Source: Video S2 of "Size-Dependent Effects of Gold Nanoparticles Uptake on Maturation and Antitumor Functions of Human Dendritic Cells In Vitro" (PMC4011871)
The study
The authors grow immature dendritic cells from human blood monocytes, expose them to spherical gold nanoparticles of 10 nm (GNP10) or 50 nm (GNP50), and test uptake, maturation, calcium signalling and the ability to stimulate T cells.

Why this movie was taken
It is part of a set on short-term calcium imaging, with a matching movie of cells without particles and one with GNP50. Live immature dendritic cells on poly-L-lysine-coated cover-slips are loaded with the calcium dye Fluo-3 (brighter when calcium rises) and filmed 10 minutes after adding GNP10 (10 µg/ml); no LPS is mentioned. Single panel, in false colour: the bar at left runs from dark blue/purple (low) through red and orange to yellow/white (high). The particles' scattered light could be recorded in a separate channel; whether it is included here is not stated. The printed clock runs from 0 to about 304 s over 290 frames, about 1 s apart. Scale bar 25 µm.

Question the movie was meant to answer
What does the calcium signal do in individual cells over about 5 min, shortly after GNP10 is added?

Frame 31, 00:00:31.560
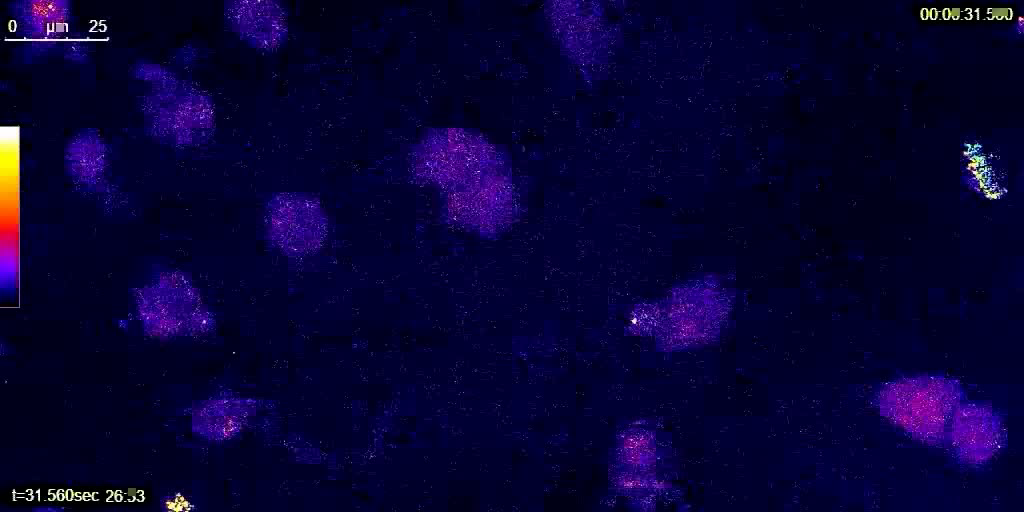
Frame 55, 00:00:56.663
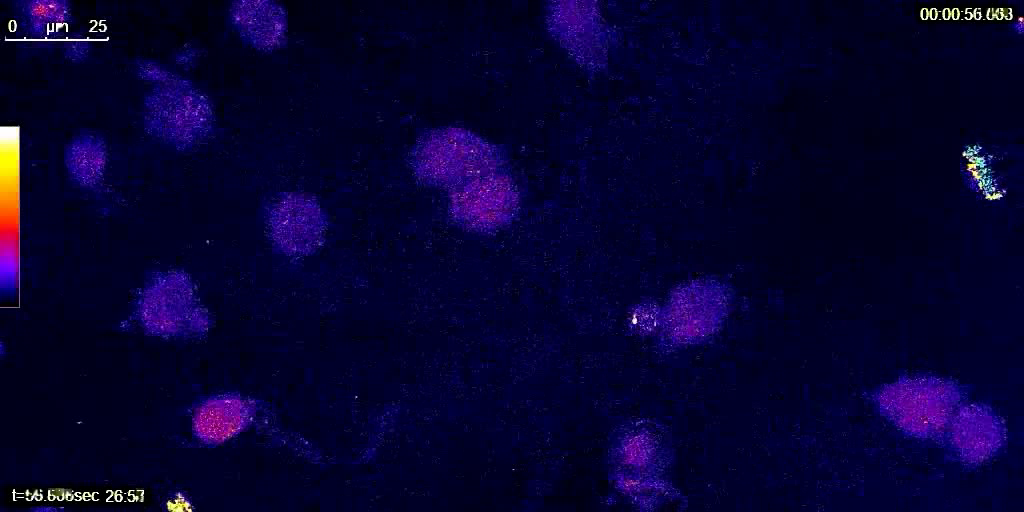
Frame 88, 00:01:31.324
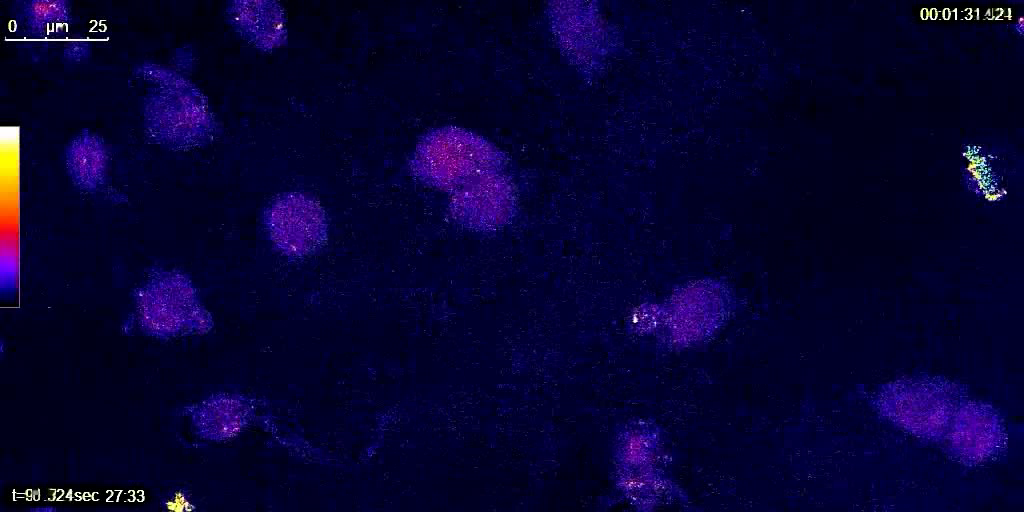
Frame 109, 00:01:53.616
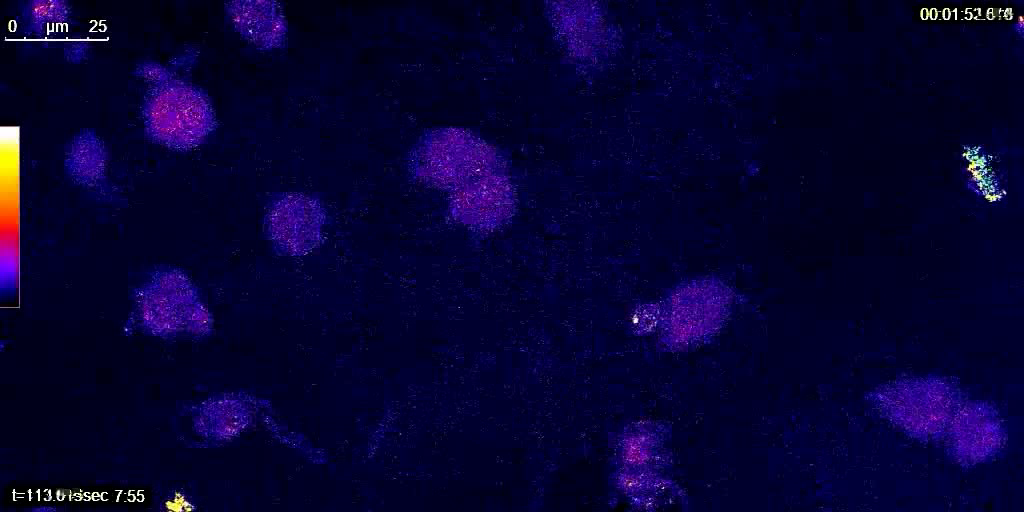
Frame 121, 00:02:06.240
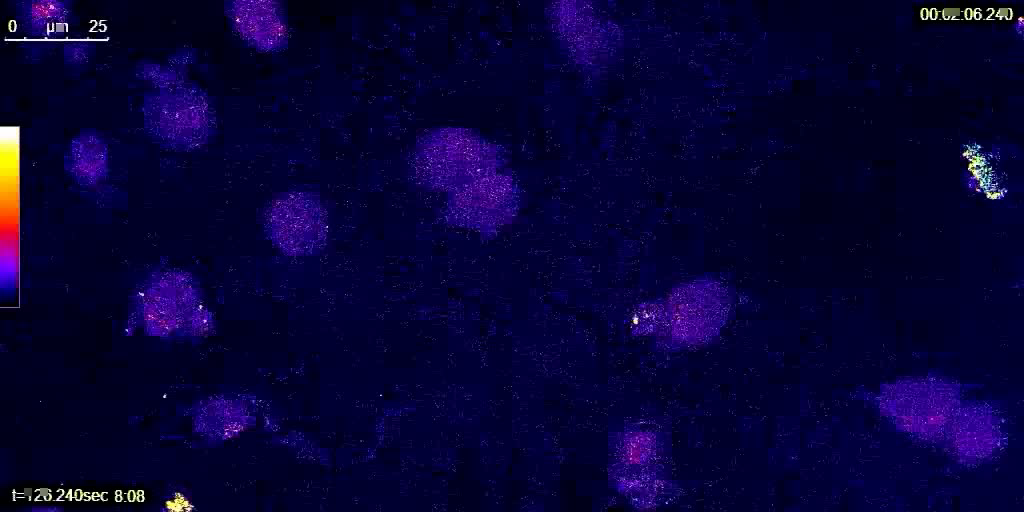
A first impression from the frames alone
The touching pair may share one roughly 19-20 s beat, with the firing passing between partners. The notes treat the two cells as independent, but their peaks interleave. In the noted peak times the upper cell peaks near 17 s, the lower near 35, 55 and 75 s, and the upper near 97 s, giving gaps of about 18, 20, 20 and 22 s. Later the upper peaks near 171 s, the lower mildly near 188-191 s, and the upper near 209 s, again about 19 s apart. The sheets agree at several of these times: upper brighter in frames 17, 91, 166 and 199, lower brighter in frame 34. Inference: one partner firing may hold off the other, or both may follow a shared slow cue, so lack of simultaneous firing need not mean lack of coupling. There is a long gap between 97 and 171 s, the lower cell's late rise is weak, and the pattern was spotted after the fact, so chance is a serious rival.

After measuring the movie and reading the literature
Touching cells' flashes interleave; shared beat not shown
Two touching immune cells flash with calcium mostly at different times, and their early flashes are unusually evenly spaced, but this is one pair, the statistics are borderline, and no shared beat or handover is shown.

First, what is missing. Coupling would need gap-junction block or apyrase, which no movie here has, and repetition in other active pairs. I opened five other movies, but of 13 further touching pairs only 1 has two or more spikes in both cells. Replication is effectively untested.

What is seen: immature dendritic cells flash with calcium one at a time, and the central touching pair does so clearly. I converted the false colour to intensity and traced each cell. The upper cell peaks at 16.8, 95.7, 171.5 and 210.4 s; the lower at 35.8, 54.7, 74.7, 98.9, 137.8, 164.1, 189.4 and 235.6 s. Strong flashes stop at the cell border. At 3 of 4 upper peaks the lower cell does not rise. Weak peaks are less safe: noise alone would give several at the lower threshold.

The proposed single beat used 8 of these 12 peaks. Among the four left out, the lower cell fires at 98.9 s, 3 s after the upper cell, continuing its own slowing train instead of yielding a turn. Nothing fires near 115 s. The chosen eight are very regular (R = 0.93); all peaks together are not (about 0.6, p about 0.35). Mutual avoidance is not significant (p = 0.13).

Several measurements go the other way. A chain of five peaks with 17-23 s gaps has p = 0.027, and this is the only one of 15 testable pairs in the movie with such a value. Even spacing of merged peaks reaches p = 0.004 if a weak late peak counts; one family-corrected test gave 0.012. Across 60 analysis settings, corrected p falls below 0.05 in 18 by shifting and 8 by shuffling, with medians 0.062 and 0.093. This is borderline, picked after the fact. The main test is weak too: it detects a beat with 2 s jitter only 26% of the time. Power in the 17-22 s band is mixed across cells.

The source paper reports spontaneous single-cell oscillations and plots an irregular control train; its text says nothing about pairs, and Figure S2 shows only averages. A modelling paper describes calcium spikes as random sequences in several cell types; human dendritic cells can form gap junctions when stimulated.

Conclusion, inferred: two separately timed cells whose spikes interleave, about 75% likely. Loose coupling remains possible. The claim covers one pair in one movie.

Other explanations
1) Contact coupling or hold-off, about 15%. For: regularity tests above; lower cell not rising at 3 of 4 upper peaks. Against: peaks 3 s apart at 95.7/98.9 s, gap near 115 s, avoidance p 0.13-0.27. No mechanism tested.
2) Shared slow cue, about 5%. Background has no consistent 17-23 s power (relative 1.20, 0.57, 0.78). But band-to-neighbour power is mixed across cells: 6.13 in a nearly flat cell (700 px), about 2 in the upper cell and the 578 px cell, 1.08 in the lower cell, below 1 in six cells. So I cannot say other cells lack this band; the lower cell, which supplies most of the proposed beat, shows no excess.
3) Imaging artefact making the main peaks, about 5%: strong peaks are cell-confined, but weak ones may be noise.
4) A chance grid in the upper cell's four peaks (R = 0.98): too few events; an isolated cell's two peaks added to them still score 0.92.

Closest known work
PMC4011871 (opened, source): spontaneous irregular single-cell oscillations in the same cells; no pair timing.
PMC2917103 (opened in part): calcium spikes in several cell types are random interval sequences; fits separate trains, different cells.
PMC7279457 (opened in part): TNF-stimulated human dendritic cells can form functional gap junctions; those passages do not describe alternating calcium spikes, and the cells differ in state.
PMC11775451 (opened in part): spike coincidence in neighbouring adrenal cells, some synchrony rather than alternation.
Vukcevic et al. was not found; known only through the source's citation.
Nearest is the source paper. Left as new: only an unreplicated timing pattern in one pair.

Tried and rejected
Keyframe rhythm and light leakage as sources of the strong peaks: rejected. Upper cell as two cells: left and right halves peak together. Lag correlation at 18-20 s: r 0.08-0.12 one way, 0.25 the other (z about 1.4). My first claim that other cells carry no 19 s rhythm: withdrawn. My first claim that six pairs argue against recurrence: withdrawn, too few spikes. One lower-cell/isolated-cell pair (262 px) gives Rayleigh p = 0.008, so such values arise without contact (1 of 15 pairs). One S1 pair is positively correlated (r = 0.58, p = 0.04; the only such pair of six tested), opposite in sign to alternation. r is negative in 9 of 13 other pairs, none below p = 0.05.

